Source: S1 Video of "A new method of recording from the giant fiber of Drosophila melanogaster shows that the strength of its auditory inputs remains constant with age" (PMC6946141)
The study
The author records extracellularly from adult flies of different ages to measure how antennal auditory neurons respond to sound and how strongly they drive the giant fiber, a descending interneuron of the escape circuit.

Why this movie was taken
It shows a typical preparation, filmed in colour by a phone on a microscope ocular. No fluorescent marker. An adult (probably wild-type Canton-S; sex and age not stated) is fixed in wax, seen from above, head left, thorax right, neck stretched between. Six tungsten electrodes: one stimulating electrode in each eye (right eye at top, left at bottom); a recording electrode at the base of the right antenna (from the left) and its indifferent electrode in the right head capsule; a recording electrode in the anterior neck (from above) and its indifferent electrode in the posterior left neck (from below). The left arista (lower) is immobilized with grease. From 7 s, suprathreshold current pulses are passed across the eyes together with brief sounds. No scale bar or clock.

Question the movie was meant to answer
What, if anything, visibly changes in the fly when the stimuli are given, and where?

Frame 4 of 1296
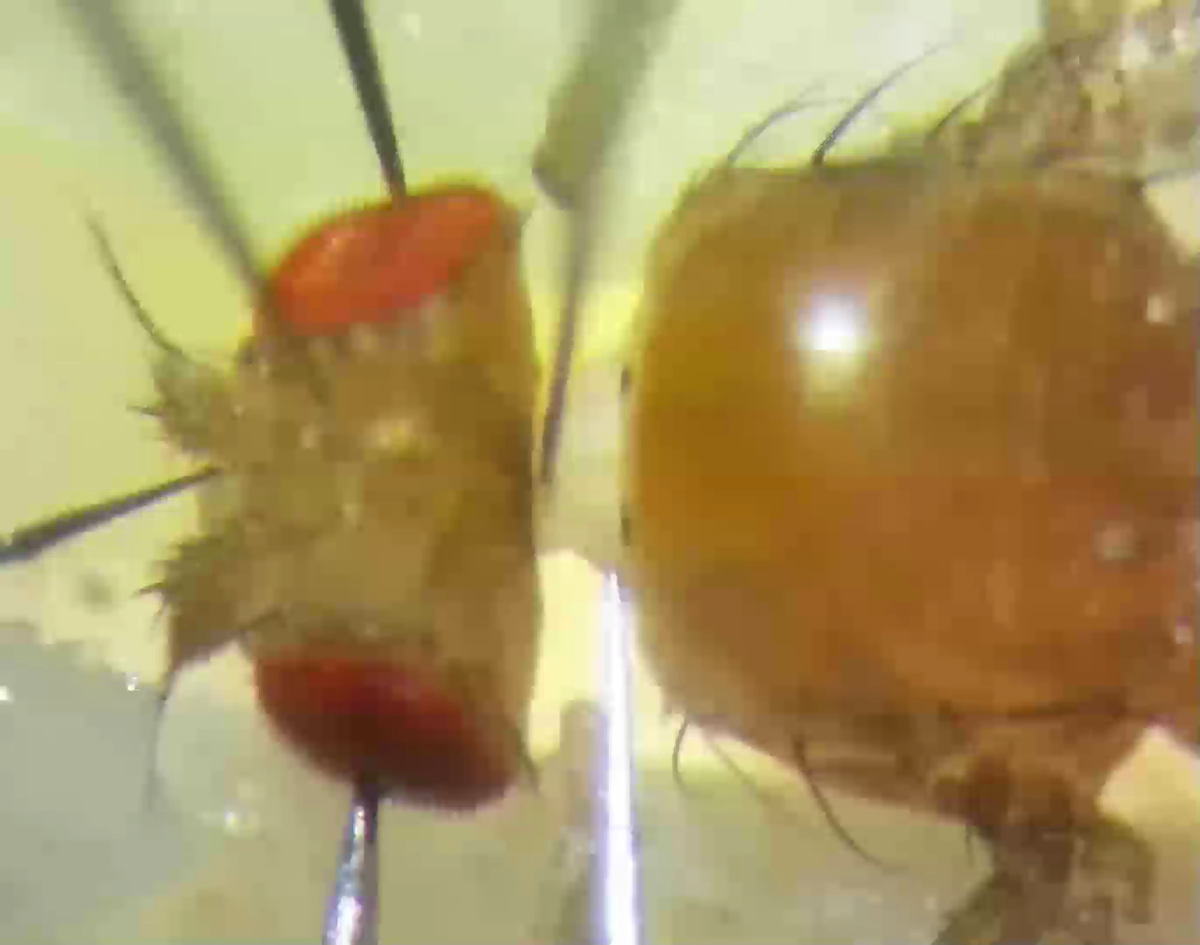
The escape circuit of this fly links its ears to its jump and flight muscles, and here it is exposed for recording at two points. Sound normally rocks the feathery arista and turns the third antennal segment, stretching Johnston's organ neurons in the second. From other work, some of these axons contact the giant fiber's dendrites in the brain through mixed electrical and chemical synapses. Each giant fiber axon descends through the neck to the thorax, where it drives the jump-muscle motor neuron directly and the flight-muscle motor neurons through an interneuron.

The experiment enters this path at both levels: sound acts through the antenna, while current across the eyes can fire the giant fibers directly, bypassing hearing. The electrode at the right antennal base samples the auditory neurons; the one in the pale, stretched neck samples descending spikes. The right arista projects freely, whereas grease on the left should limit that ear's input.

The fly is restrained and not yet stimulated, with head and thorax intact around the electrodes. One frame cannot show stillness, and spikes are invisible here, so any visible response should be muscular, probably a twitch of the thorax, wing bases or legs.

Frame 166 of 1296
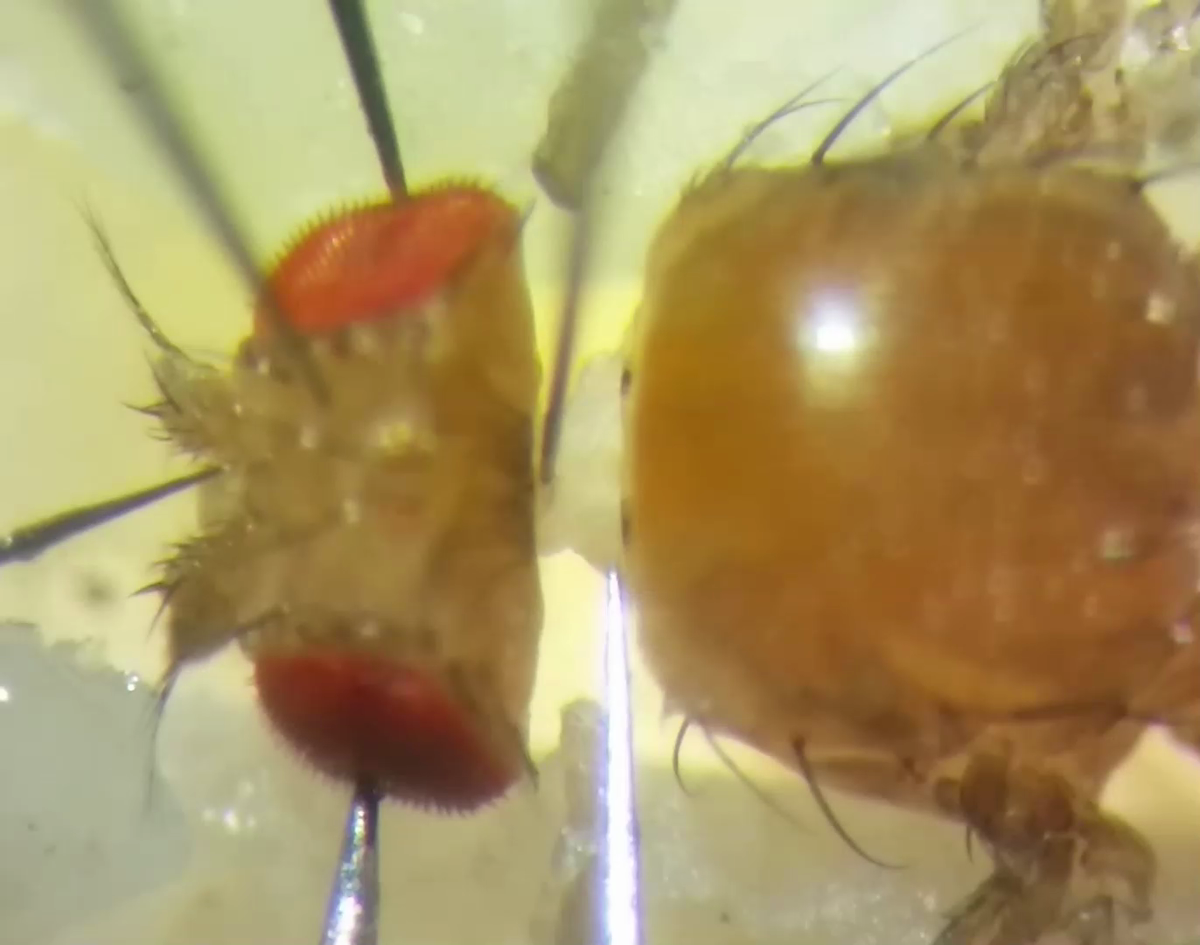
The fly stays at rest, with no struggling and no twitch. The head, neck, thorax, wing base and leg base hold their positions, and the electrodes stay seated. Only the right antenna stirs: near frame 157 its arista tips slightly backward, the second segment follows by less, and the left antenna does not join in. Such a small, one-sided shift is probably a spontaneous change in antennal muscle tone, and it sets the scale of movement to expect without stimulation. If the phone recorded at about 30 frames per second, this interval ends before stimulation begins at 7 s, making it the baseline for judging any later response.

This fits an escape circuit that is not being driven. In other work, even sound-evoked input alone does not normally bring the giant fiber to threshold [PMC4833477], so its jump and flight motor neurons are probably not being recruited. Wax restraint also limits movement. The stillness says nothing about the auditory neurons, since Johnston's organ can be active without moving any muscle.

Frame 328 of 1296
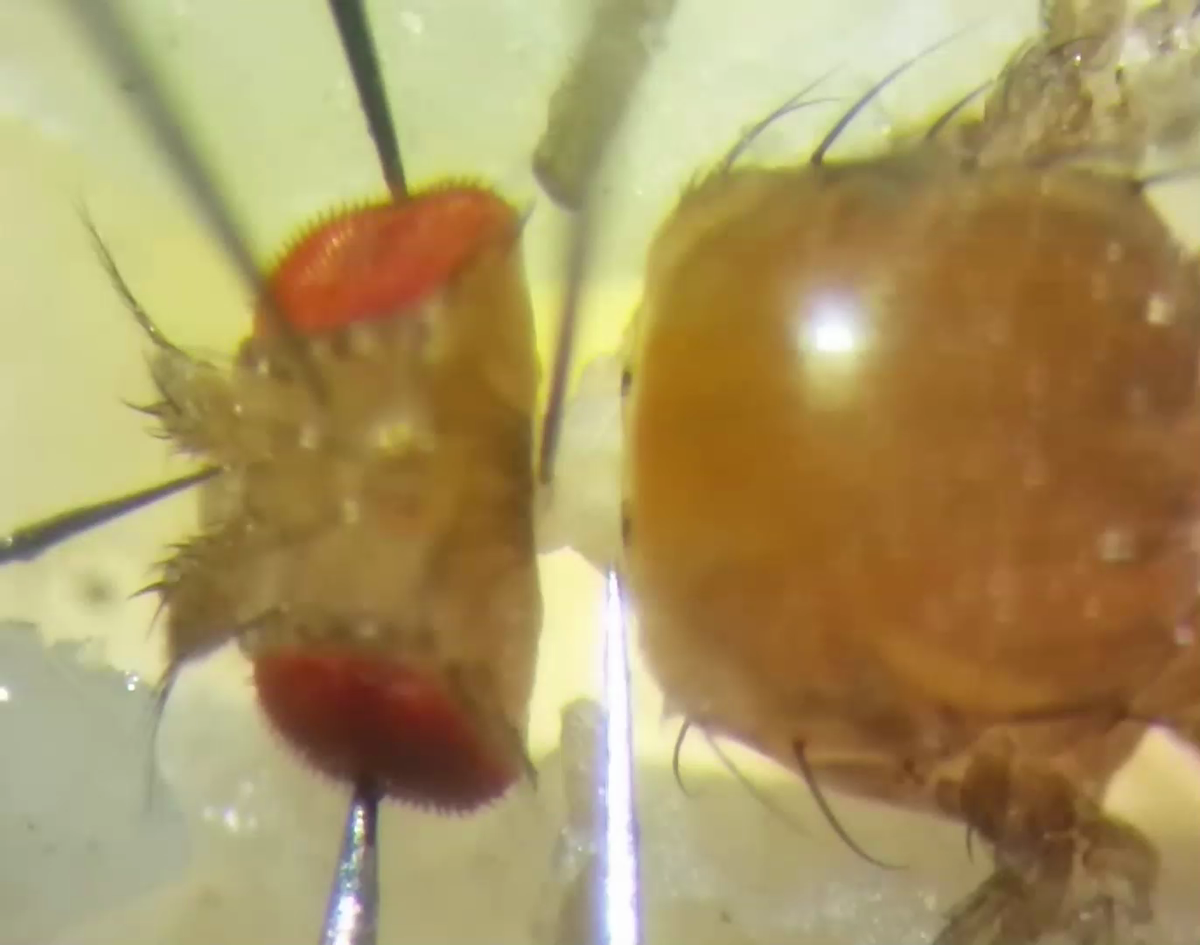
The fly begins to respond. Both antennae jerk backward within three frames at frame 229 (about 7.6 s at 30 frames per second), just after stimulation should have begun, and again, more weakly, at frame 301, some 2.4 s later. After the first jerk they flick back several more times over about 1.5 s before swinging forward. None of this was seen in the baseline.

The second segments move as well as the right arista, so muscle is acting: in other work, muscles in the first segment move the second, while the joint to the third, used in hearing, is passive [PMC12669834]. The eye current probably excites antennal motor neurons or muscles, directly or through the brain.

The thorax moves at the same moments. At both jerks its left lateral bristles hop forward and the wing base shifts toward the midline, while the wax stays still, and the visible leg base shifts backward. The shifts are small, roughly a tenth of the arista's at the first jerk. Jump and flight muscles driven by the giant fibers are a likely cause, though other descending neurons could contribute. The leg base stays displaced for more than a second, longer than a single twitch.

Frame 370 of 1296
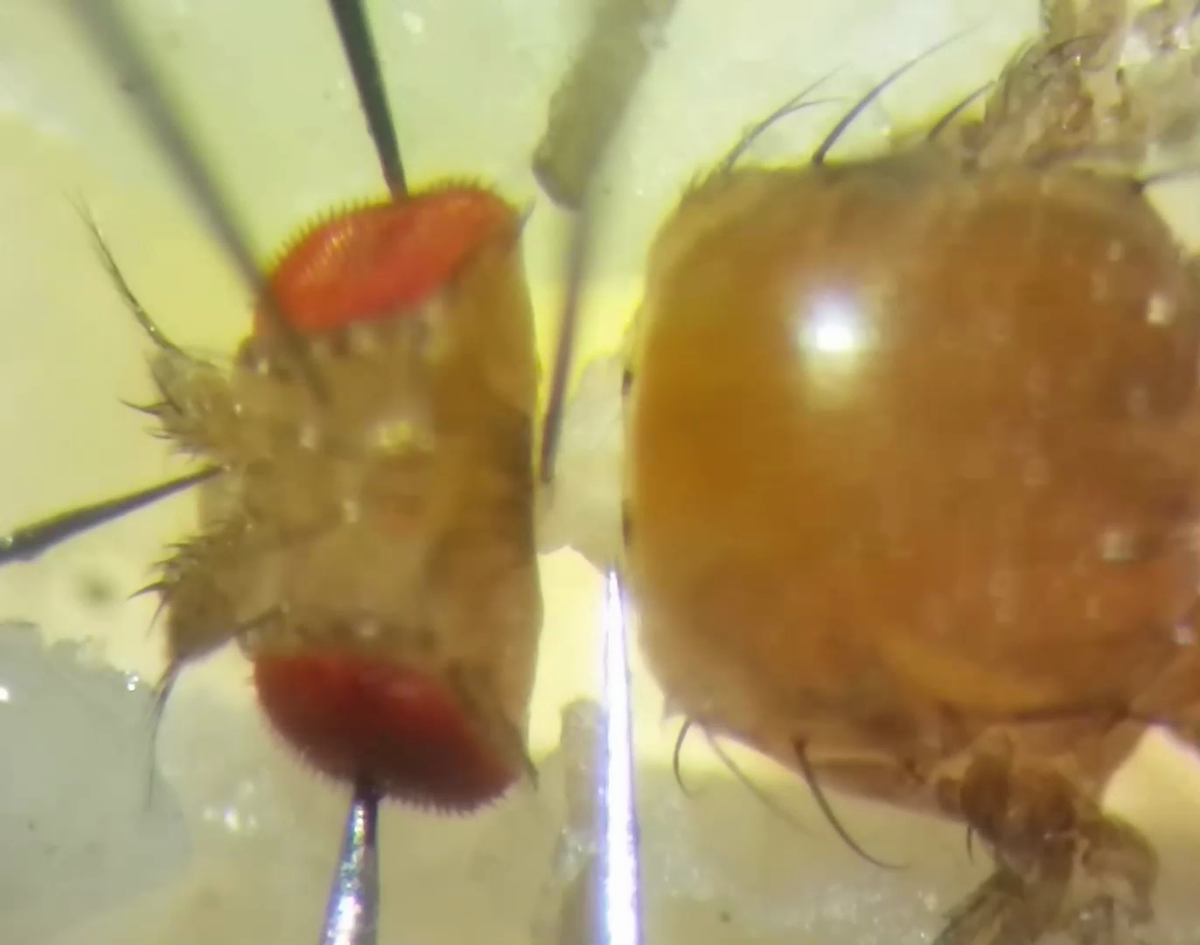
The fly makes no new jerk and settles. Both antennae hold a forward posture, slightly farther forward than in the baseline, and the head is still. The left thoracic bristles and the leg base ease slowly back from the positions they took at the last jerk, so leg, flight or body-wall muscles are probably losing tone, or the cuticle is springing back.

This is what a pause between stimuli should look like. The two earlier jerks were about 2.4 s apart, and this interval of about 1.4 s lies wholly inside the next such gap. The fly therefore does not jerk at random here, and the antennal muscles return to rest before the next stimulus is due. The stillness does not show that auditory neurons or giant fibers are silent, because neither needs to move anything visible.

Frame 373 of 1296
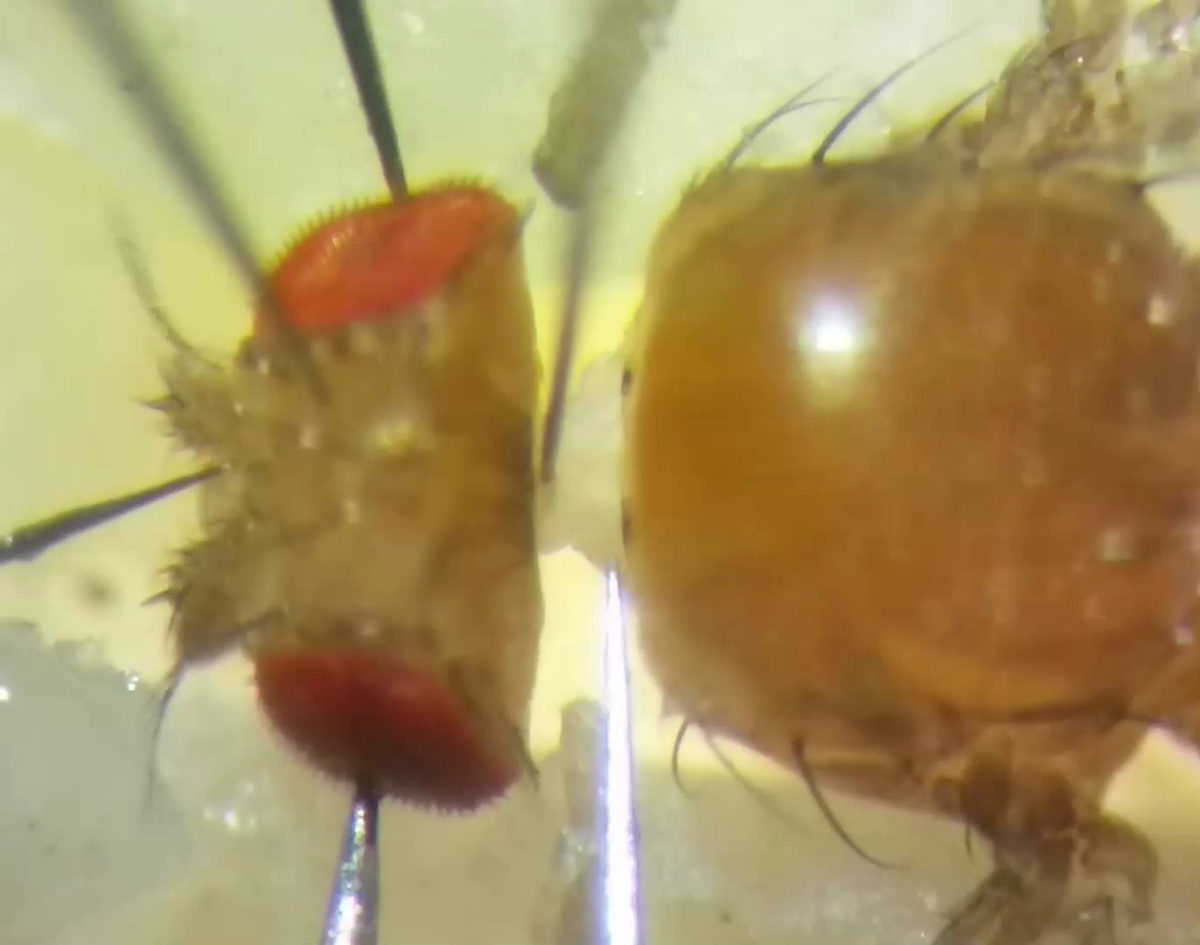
Both antennae jerk backward toward the head within three frames, the largest jerk so far. The large bristles on the second segments shift together on the two sides and the right arista swings back, blurred by speed or by tilting out of focus. The eyes and head capsule barely move and the antennal electrode's shaft stays put, so this is not a jolt of the preparation.

This jerk comes 72 frames after the last one, the same spacing as between the first two, about 2.4 s at 30 frames per second. Such regularity fits a stimulus better than spontaneous flicks. Sound should rock the third segment and arista, not pull back both second segments, including that of the greased left antenna. The current across the eyes therefore probably excites the antennal motor neurons or muscles, directly or through the brain.

The thorax twitches in the same three frames: its left lateral bristles hop forward and the wing base shifts toward the midline by a small amount while the wax stays still. This is consistent with giant fiber output to jump or flight muscles, although other descending neurons could do the same.

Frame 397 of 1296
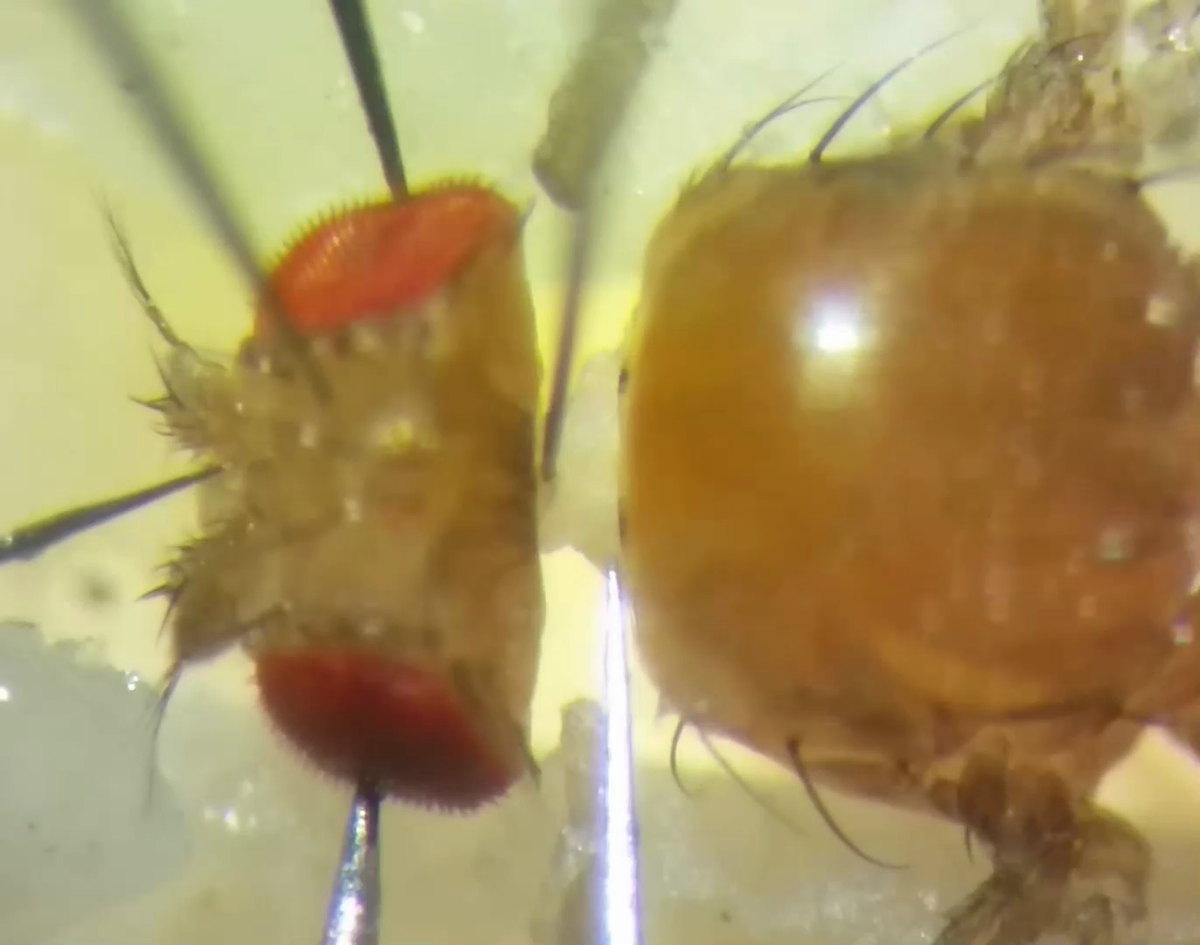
The antennae begin to relax, then are drawn back a second time. The right arista comes back into focus and swings most of the way forward within about six frames (0.2 s at 30 frames per second), and the second segments follow. From about frame 382 both antennae retreat again over some 10 frames and stay retracted. This second retraction is slower than the jerk and outlasts it, so antennal muscles are probably holding a sustained contraction, not twitching once.

The body joins in. From about frame 388 the thorax moves forward, with its front edge, lateral bristles and leg base all advancing steadily, while the head begins to draw back and the neck gap narrows. The wax stays still, so the fly itself is moving. Neck retractors and leg or body-wall muscles are probably contracting together, as in a brief struggle. It builds over a third of a second, too slowly for a giant fiber twitch of tens of milliseconds. It may be an after-effect of the stimulus, but spontaneous movement is possible.

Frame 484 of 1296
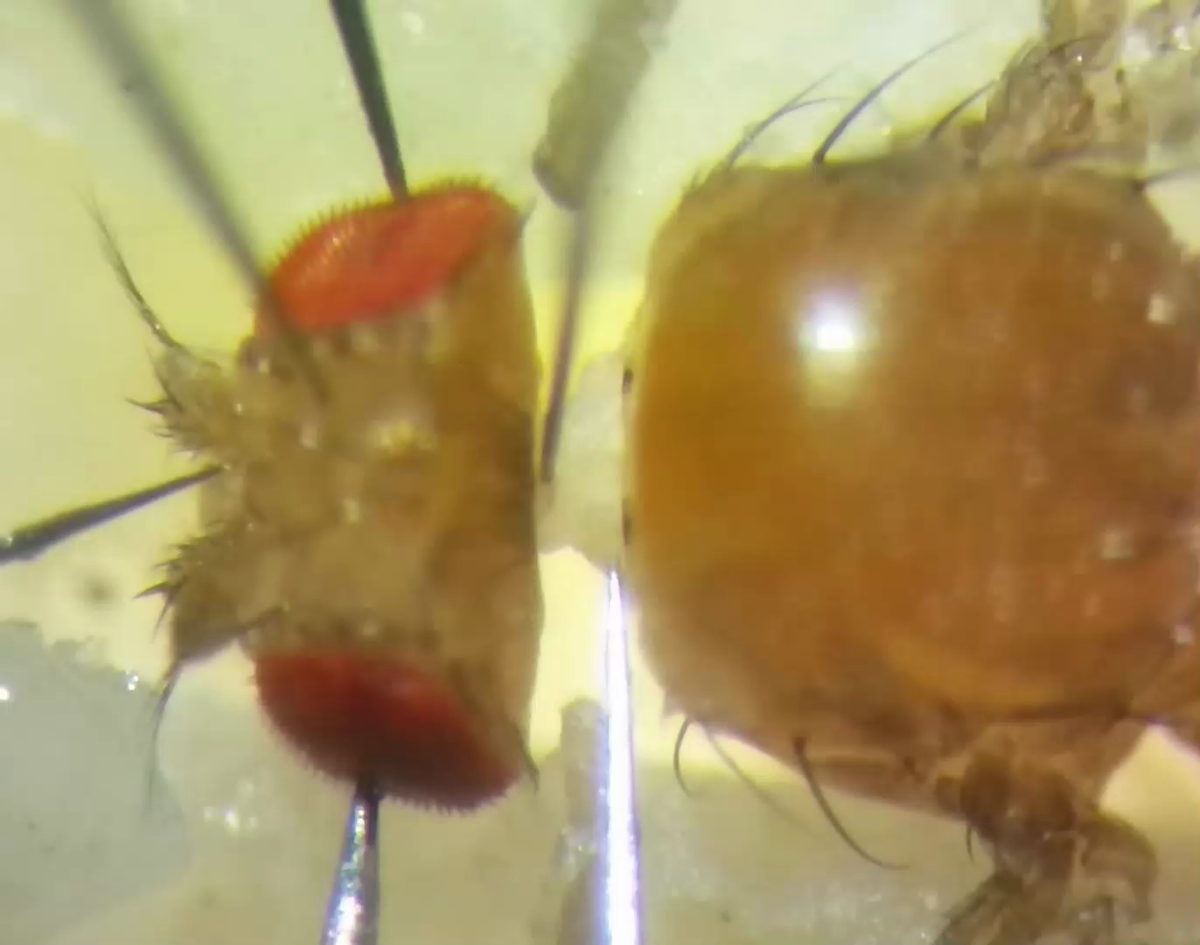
The fly completes a whole-body pull and then lets go. The thorax keeps advancing until about frame 430, the left side farther than the right, and the leg base moves with it. The head draws back slightly, so the exposed neck shortens by nearly a tenth, and both antennae stay retracted. Neck, leg or body-wall and antennal muscles are probably contracting together for more than a second, as in a restrained struggle; the electrodes moved too little to have pushed the thorax.

Release starts near frame 430 and speeds up at frames 445-448, when the leg base and left bristles spring back and the antennae swing forward. Frame 445 is 72 frames after the last jerk, when another stimulus is due. No backward jerk appears, probably because the antennae were already drawn back. The stimulus may have cut the pull short, but the release had already begun.

The antennae then pull back once more, by less, from about frame 463, with no thoracic advance. By the end they are forward again.

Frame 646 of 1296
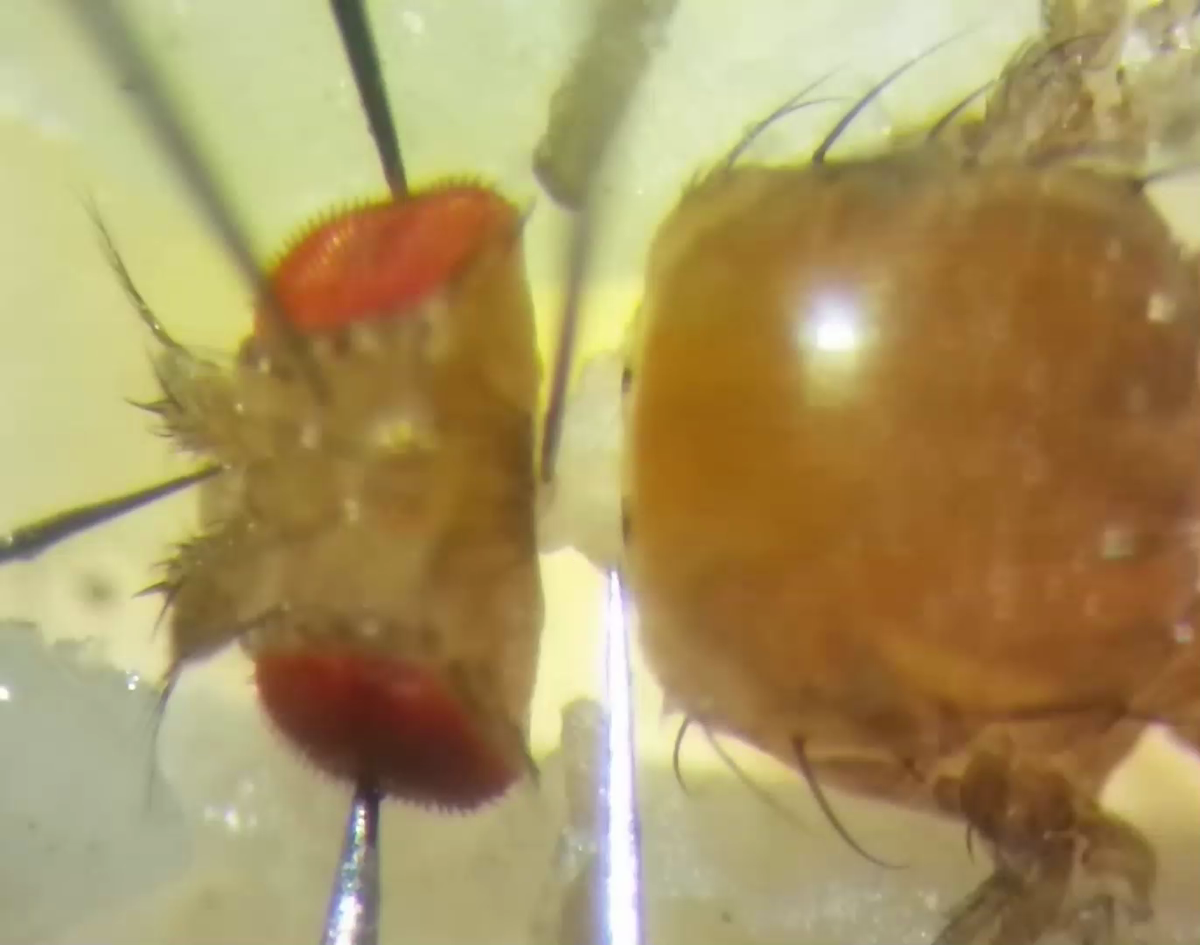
The antennae jerk backward twice more, at frames 520 and 592, each within three frames and on both sides, and each time swing forward again within a fraction of a second. These jerks are 72-75 frames apart, about 2.4 s at 30 frames per second, and they keep step with the earlier ones once the stimulus due near frame 445 is counted. The antennal muscles are therefore probably being recruited by each eye pulse, and a spontaneous rhythm with such steady timing is unlikely.

The thorax responds with each jerk, though weakly. The left lateral bristles hop forward and the wing base shifts toward the midline, more clearly at frame 592 than at 520, while the wax stays still. This again fits brief output to flight or jump muscles, probably through the giant fibers, but the movement is near the limit of what can be seen.

Between jerks the fly is mostly quiet. The head turns very slightly to the left near frame 560 and returns, probably through a small change in neck muscle tone.

